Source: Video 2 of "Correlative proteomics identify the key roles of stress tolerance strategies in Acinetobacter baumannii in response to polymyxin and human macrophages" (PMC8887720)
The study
The authors use proteomics to follow how the multidrug-resistant A. baumannii strain AB5075 and macrophages respond to each other and to polymyxin B, then test transposon mutants in selected bacterial genes. One is spoT, which encodes a (p)ppGpp synthetase/hydrolase, a regulator of the stringent (nutrient stress) response.

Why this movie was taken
It is one of six, covering wild type and spoT mutant at 0, 0.25 or 0.5 mg/L polymyxin B. This one is the spoT transposon mutant with no polymyxin B, the untreated control for that strain. Only bacteria are present, in RPMI medium with 10% heat-inactivated serum in a channel slide at 37°C. The image is a single greyscale field with no fluorescent marker described; the imaging mode is not stated. 20× magnification, one image every 10 min for 24 h, played at 7 frames per second. No clock or scale bar is visible in the frames supplied.

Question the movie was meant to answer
How do the number and size of spoT mutant cells behave over 24 h without the antibiotic?

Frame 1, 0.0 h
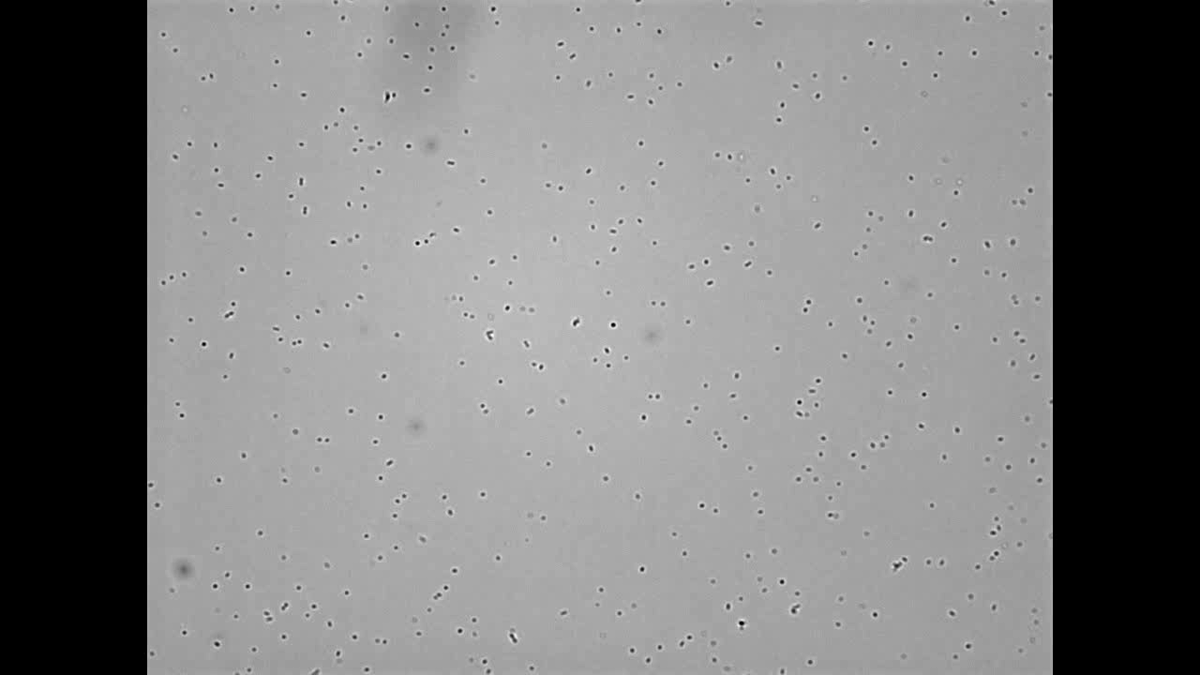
The system is a population of *Acinetobacter baumannii* AB5075, a non-flagellated Gram-negative coccobacillus, growing without macrophages in warm, serum-supplemented RPMI. A cell normally takes up nutrients, elongates, then constricts at mid-cell into two daughters, so cell size reflects the balance between growth and division. The alarmone (p)ppGpp helps set that balance: in other bacteria it rises on starvation, cutting ribosome production and slowing growth. In many relatives SpoT both makes and degrades it, but *A. baumannii* SpoT only degrades it, while RelA makes it (PMC9974481, PMC12742793). Losing SpoT should therefore raise (p)ppGpp. A clean deletion of *spoT* alone could not be obtained in *A. baumannii* in one study (PMC12742793), so this insertion may leave partial activity or be compensated; the movie cannot show which. With no polymyxin B attacking the outer membrane, this run asks how the mutation alone affects proliferation and cell size as nutrients are used up.

At the start, the population is sparse, with a little over 400 mostly single cells spread across the field and no microcolonies. Most are compact, round to short-oval bodies, as expected for coccobacilli that are newly seeded and probably not yet growing fast. A few doublets and short rods may be dividing cells or touching neighbours. Fainter cells probably lie at other depths, so paleness is not evidence of death. One frame cannot establish viability or growth rate.

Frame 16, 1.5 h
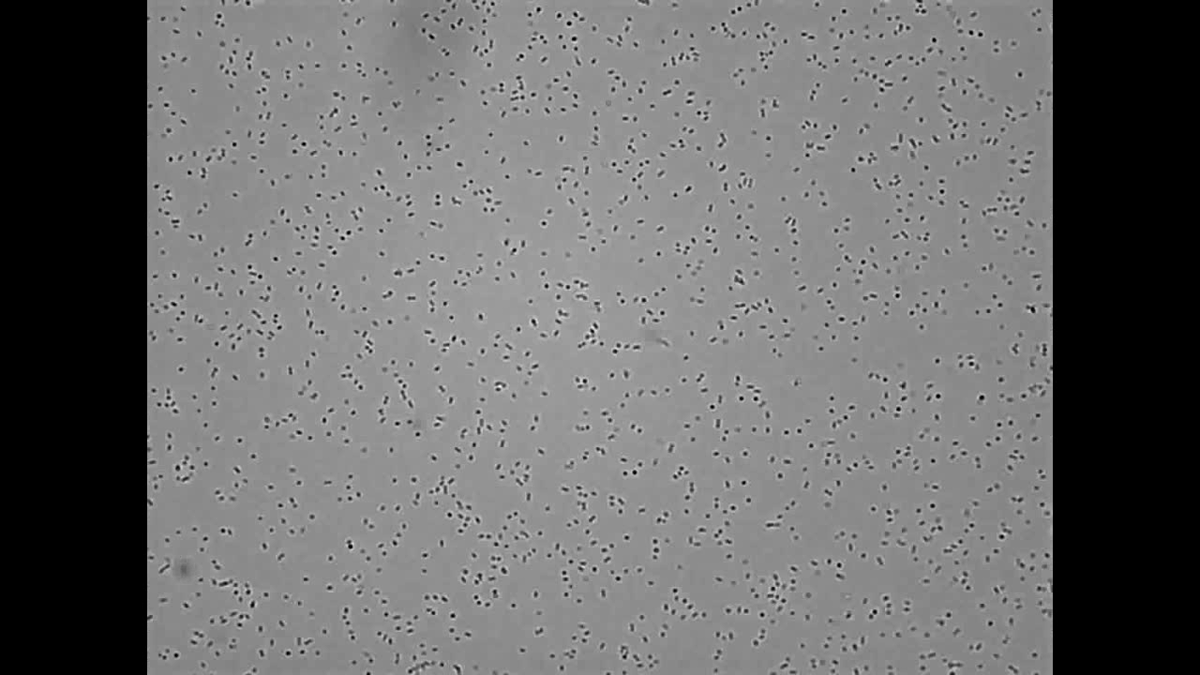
The spoT mutant population is expanding, so the mutation does not stop growth in this medium. Cells in the focal plane increase about 3.7-fold, from roughly 420 to 1,570. There is no clear lag: the count is already up by almost half at 0.5 h, then climbs faster, by about two-thirds between 1.0 and 1.5 h. Isolated cells also become about 10% longer, and short rods and end-to-end pairs are more common, as expected when coccobacilli take up nutrients, elongate and constrict before separating. If division supplied the whole increase, the population would be doubling about every 45 to 50 minutes, a plausible rate at 37°C.

Some of the rise may instead be cells settling from the medium, especially in the first half hour. Cells change position between images, so lineages cannot be followed and the two sources cannot be separated. The cells form loose groups rather than compact microcolonies, so daughters probably drift apart, being weakly attached. No long filaments appear, so division seems to keep pace with elongation so far.

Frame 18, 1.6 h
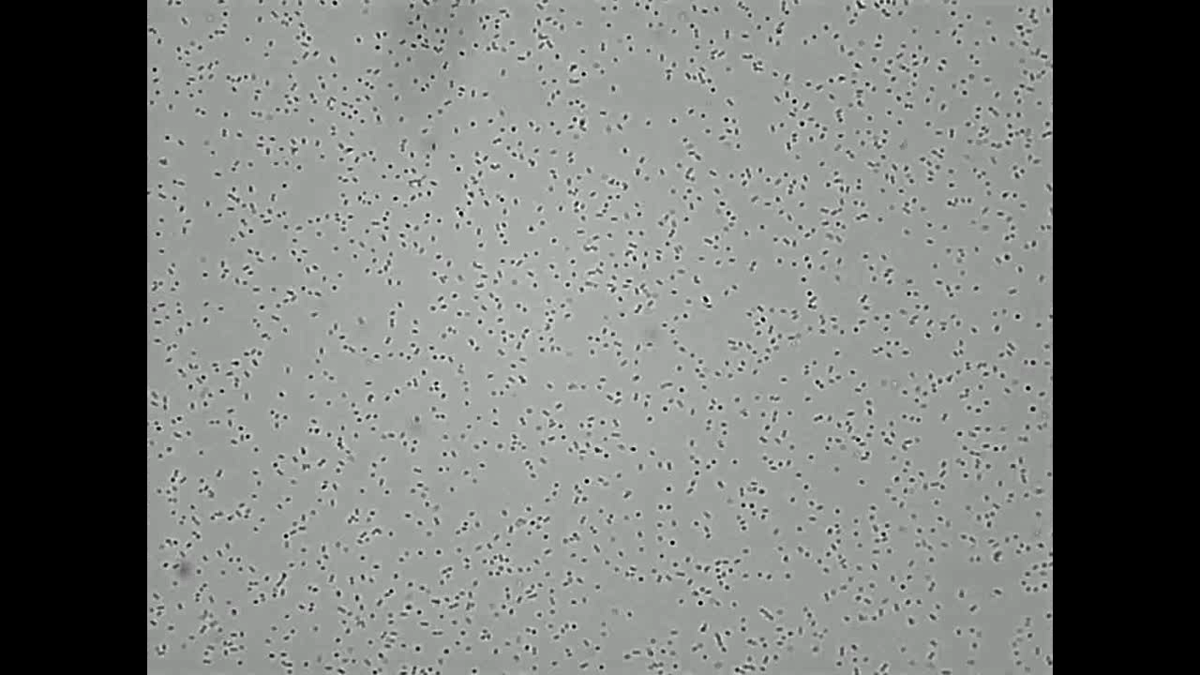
The spoT mutant population gains about 30% more in-focus cells in a single ten-minute imaging step, still as short coccobacilli. The gain is patchy but spread over the whole field, with every region rising, so it is not one local influx. Doubling every 45 to 50 minutes would add only some 15% in ten minutes, so division alone probably does not explain the step. Cells settling onto the focal plane are likely contributors, as are partly synchronous divisions in which the rods and pairs seen at 1.5 h separate; both make single-step counts a poor measure of growth rate.

Neighbour arrangements are almost completely replaced, so most cells are probably not firmly attached. *A. baumannii* lacks flagella, so Brownian motion or medium flow are likelier causes than swimming; pilus-driven twitching or a stage shift cannot be excluded. Single ovals, short rods and pairs persist without filaments, so cell size has not visibly changed.

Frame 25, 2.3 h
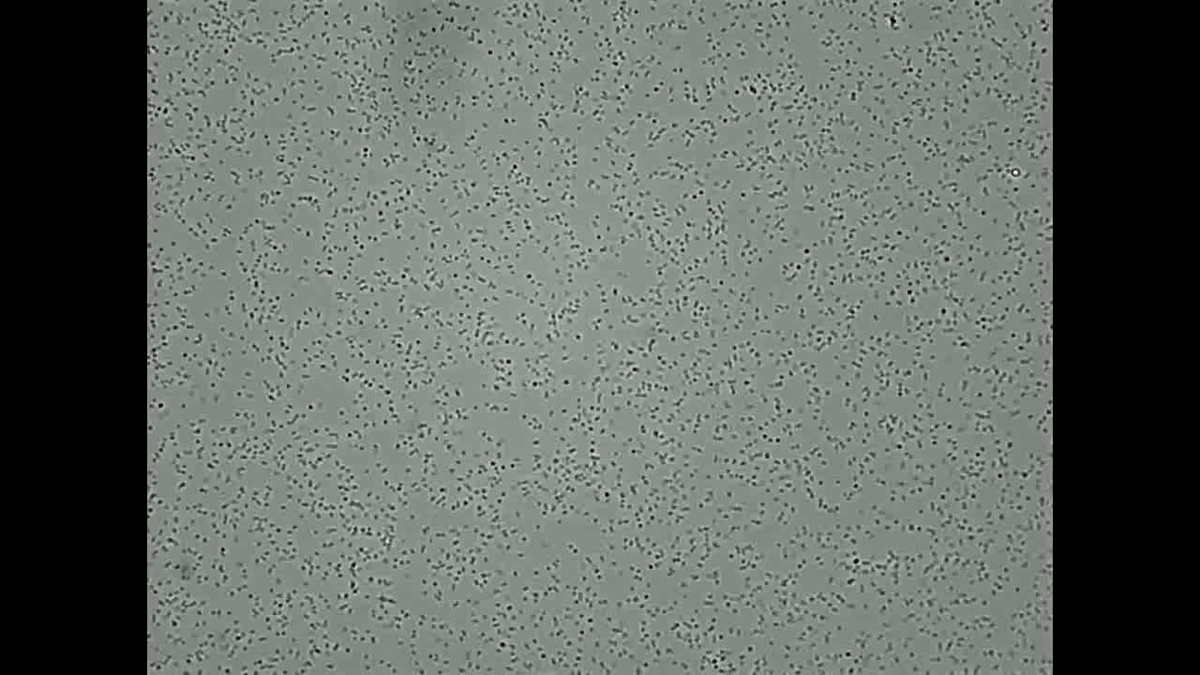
The spoT mutant population keeps proliferating, and cell number in the focal plane nearly doubles in about 40 minutes, from roughly 2,050 to 3,850. The gain is front-loaded: each of the first two images adds 20 to 27%, the later ones only about 10%. Growth may already be easing, although neighbours that merge in a denser layer lower the count and settling cells inflate it. There is no plateau, so nutrients are probably not yet limiting and any (p)ppGpp imbalance is not blocking growth.

The cells look smaller than at 1.6 h mainly because they have become fainter. Measured at half their own contrast, isolated cells keep the same length and width, and short rods and pairs remain. Elongation and division therefore still appear balanced. Cells lying slightly above or below the focal plane as the culture thickens would fade in this way without shrinking.

Neighbours still reshuffle between distinct images and newcomers fill gaps instead of forming microcolonies, consistent with daughters remaining weakly attached and dispersing.

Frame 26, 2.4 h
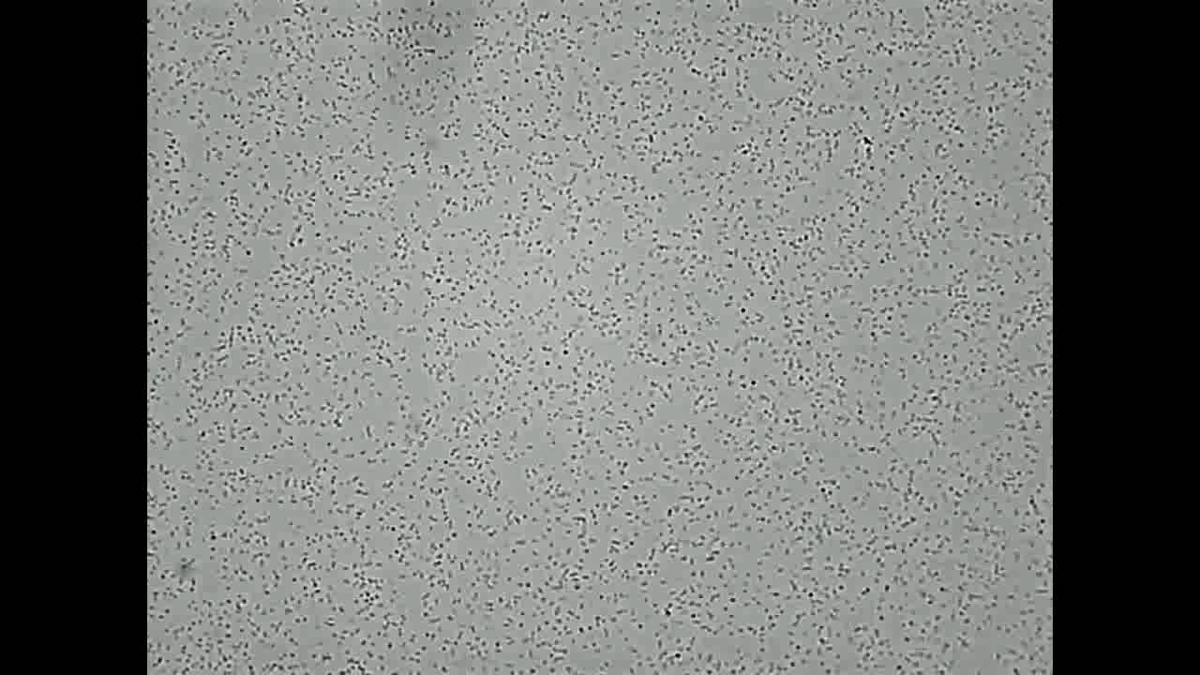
The *spoT* mutant population is still in its growth phase, and this single imaging step adds about 10% more in-focus cells. A 40-minute doubling would add about 19% in ten minutes, so the slower steps seen approaching 2.3 h continue, though merging of close neighbours hides some of the gain. There is no sign of a population-wide stop or loss of cells, so nutrient exhaustion is not evident.

Most cells are compact ovals, with some short rods and touching pairs and no filaments. Their measured length is unchanged, so division still seems to keep pace with elongation. They are again a little fainter, which makes them look small and can erase the palest ones, so neither small size nor the small empty patches can be taken as biological. Neighbour arrangements have again been replaced without microcolonies forming, which fits loosely attached cells drifting between images, though a shift of the field could contribute.

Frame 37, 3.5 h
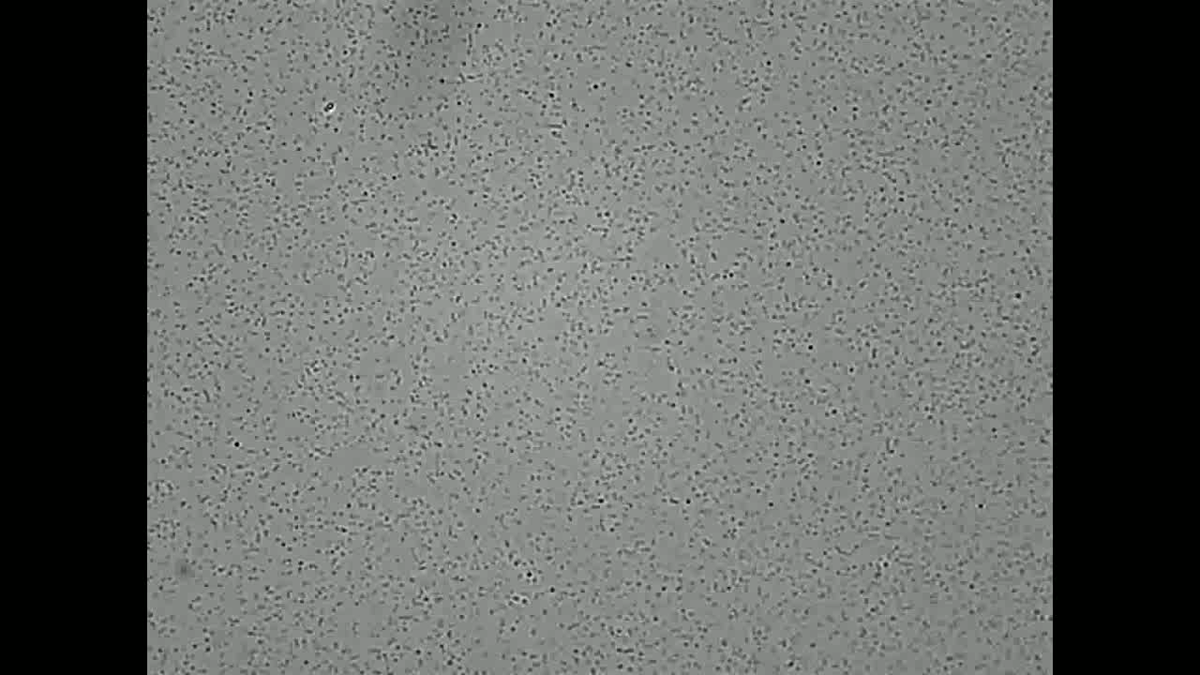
The *spoT* mutant population is still gaining cells in the focal plane, but far more slowly than before. A 40-minute doubling would have tripled the count over this interval, whereas it rises from about 4,200 to at most 4,800 near 3.1 h and then stays level or dips as cells fade. Growth may be slowing; *A. baumannii* depends on oxygen, so its supply in the channel could limit growth before nutrients run out. Excess (p)ppGpp, expected when SpoT can no longer degrade it (PMC9974481), could also restrain growth, but nothing here reports it. Alternatively, many daughters may remain suspended out of focus, or faint cells may be missed.

The cells look smaller and less rod-like, but they have mainly lost contrast: at half their own contrast, isolated cells are as long and wide as at 2.4 h. No shrinkage is therefore demonstrated. Elongation and division probably remain balanced as growth slows. No filaments, microcolonies or widespread cell loss appear.

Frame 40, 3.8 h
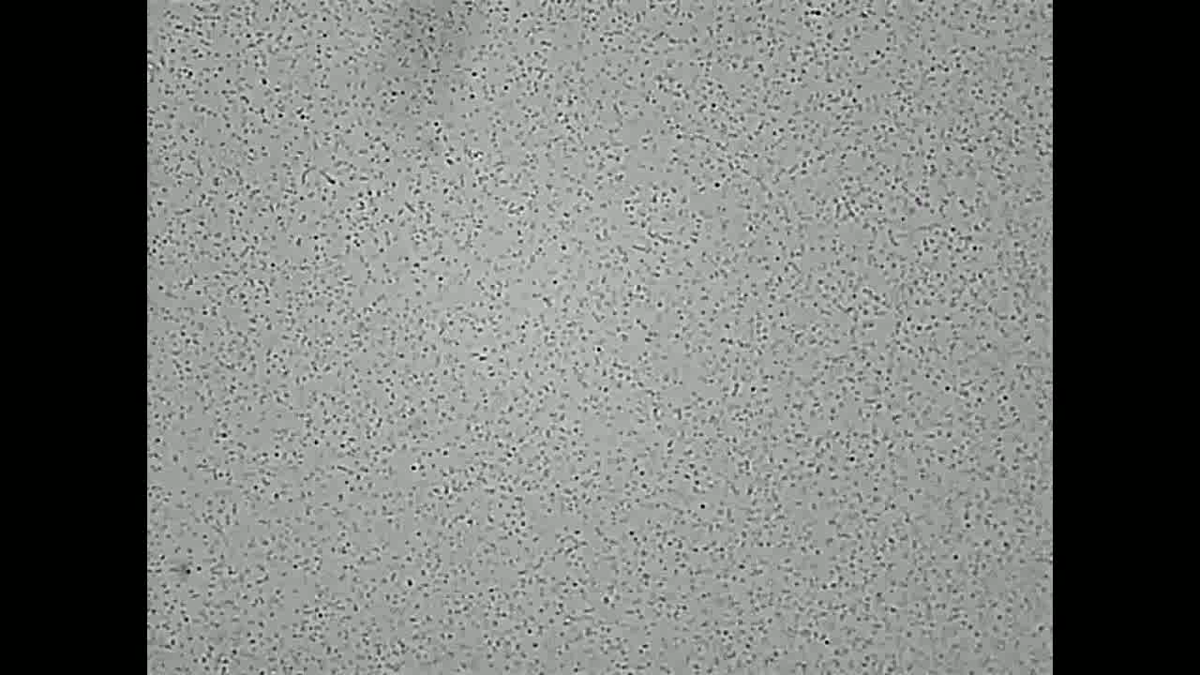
The *spoT* mutant population has reached similar density by 3.8 h, with at most about a tenth more cells standing out than at 3.5 h. A 40-minute doubling would have added roughly 40%, so the slowdown noted at 3.5 h seems to persist, although crowding and daughters suspended out of focus could hide a larger rise. Contrast has recovered only slightly, and typical cells are no shorter or narrower than before, so most of the population still appears to divide at an unchanged size.

A few much longer, slender and sometimes curved bodies now stand out among thousands of short cells. They could be filaments that kept elongating without dividing, or daughters still joined in chains; septa cannot be resolved. They are too long to have grown from ovals in one ten-minute step, so they probably drifted in or came into focus. In *A. baumannii*, strains unable to make (p)ppGpp form some filaments in stationary phase (PMC12742793), but losing SpoT, which degrades it, should push the level the other way. So few long bodies here do not show that *spoT* is responsible.

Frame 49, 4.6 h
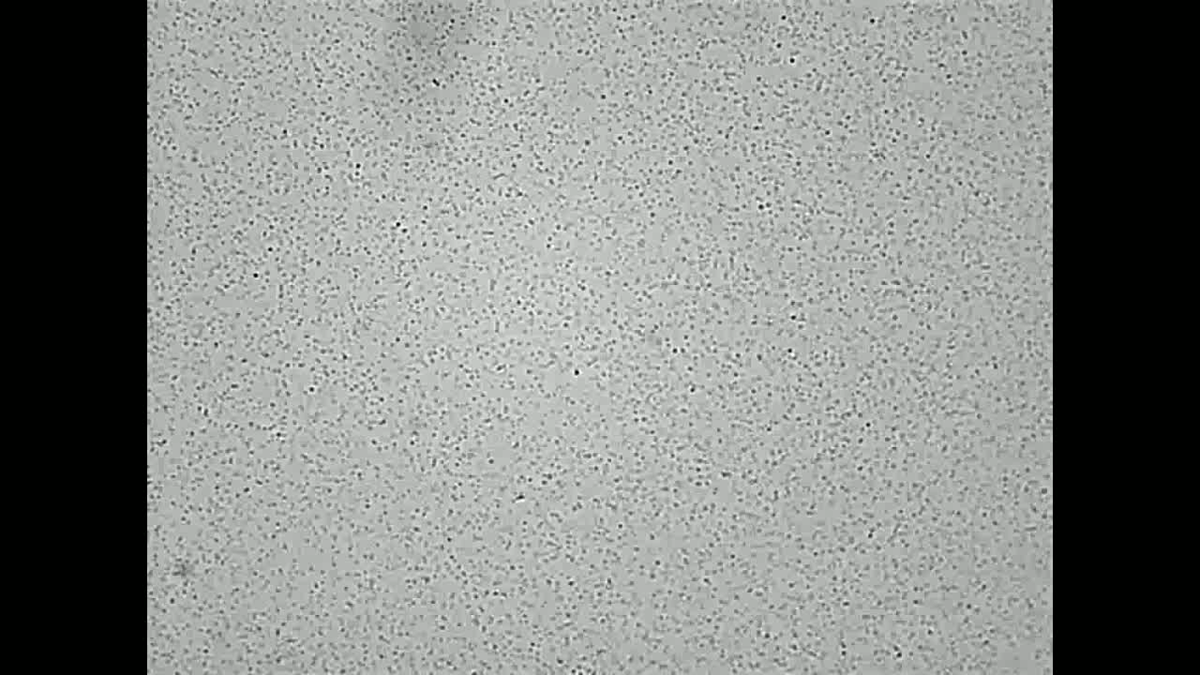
The *spoT* mutant population is gaining cells in the focal plane only slowly: over about 50 minutes its density rises by under a tenth, where a 40-minute doubling would have more than doubled it. The slowdown is therefore persistent, consistent with a move toward stationary phase, probably from falling oxygen or nutrients. Daughters suspended above the focal plane, or merging with neighbours in a crowded layer, could still hide some growth.

Nearly all cells are small, separate ovals, evenly spread and fainter than at 3.8 h, with few distinct rods. Their measured length and width have not changed, so the delicate look reflects weaker contrast, and elongation and division probably remain in step as growth slows.

Occasional long or curved bodies appear until about 4.5 h, but none stands out at 4.6 h. They may have drifted away, lost focus or, if chains, separated. Because they have not become commoner, a spreading division block is unlikely. No widespread cell loss or microcolonies appear.

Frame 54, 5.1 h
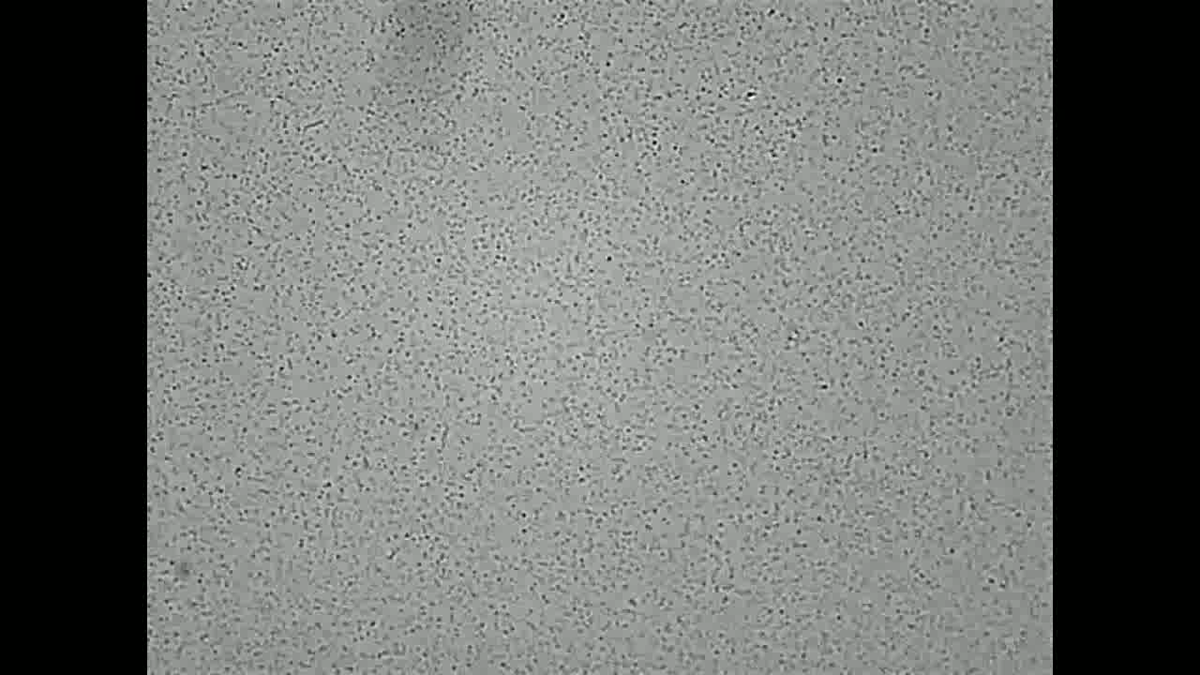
The *spoT* mutant population is still close to its plateau in the focal plane. Over half an hour the small cells become slightly more crowded at most, whereas a 40-minute doubling would have added nearly 70%. Slow division as oxygen or nutrients run down would fit, but so would continued growth with daughters suspended above the plane, so this is not proof of stationary phase. Most cells remain separate small ovals, with no measurable change in size, no microcolonies and no widespread loss.

A few long, slender bodies stand out again at 5.1 h, including a close pair lying roughly side by side. Their return suggests that those seen earlier had drifted away or lost focus, and makes separation of chains a less necessary explanation for their absence at 4.6 h. A small subpopulation probably fails to divide or to separate after division, while the great majority still divides into short cells. Whether *spoT* loss causes this needs the wild-type movie.

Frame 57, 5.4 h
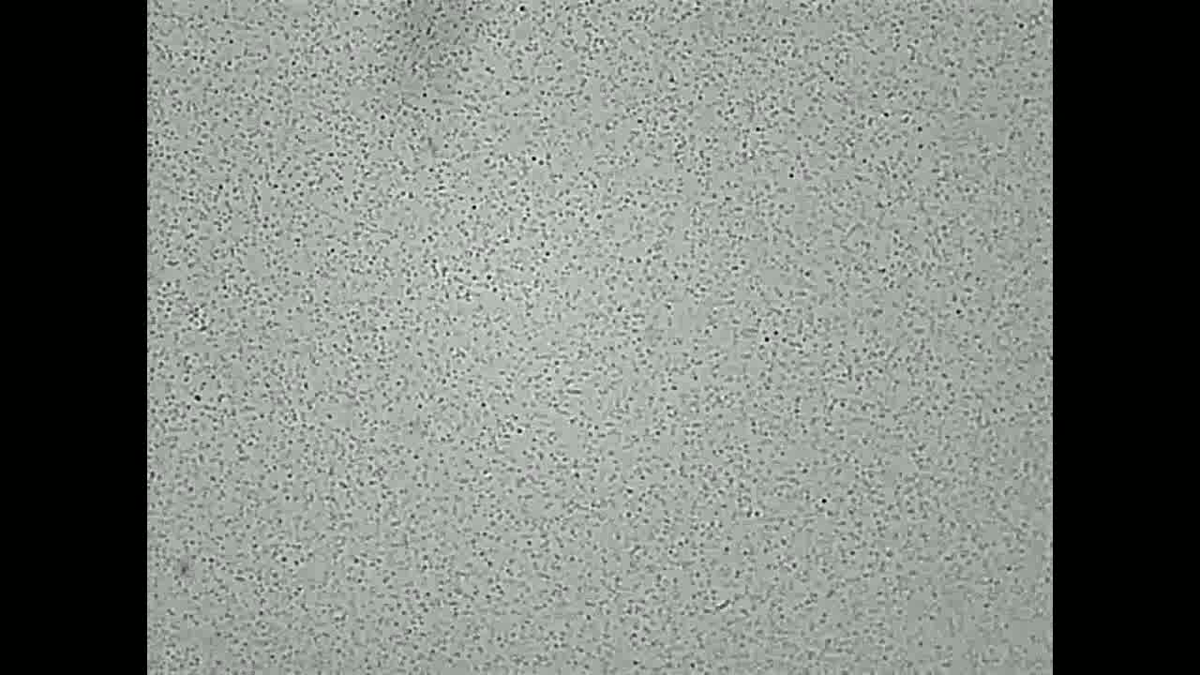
The *spoT* mutant population stays near its plateau in the focal plane. Over about 20 minutes at most a tenth more cells stand out, and contrast sharpens at the same time, where a 40-minute doubling would have added roughly 40%. Division is therefore probably slow, as expected if oxygen or nutrients are running down, although daughters suspended above the plane would still be missed. Nearly all cells remain small, separate ovals with no measurable change in size, so the remaining growth and division appear roughly balanced.

The side-by-side long pair seen at 5.1 h is gone from its place within one imaging step. A few other long or curved bodies appear elsewhere before the current frame, where none stands out clearly. This turnover fits rare filaments or chains drifting through the plane, and gives no sign that they are becoming commoner. Neighbours are again rearranged, so most cells are still probably unattached; a small loose cluster near one edge is too isolated to indicate microcolony formation.

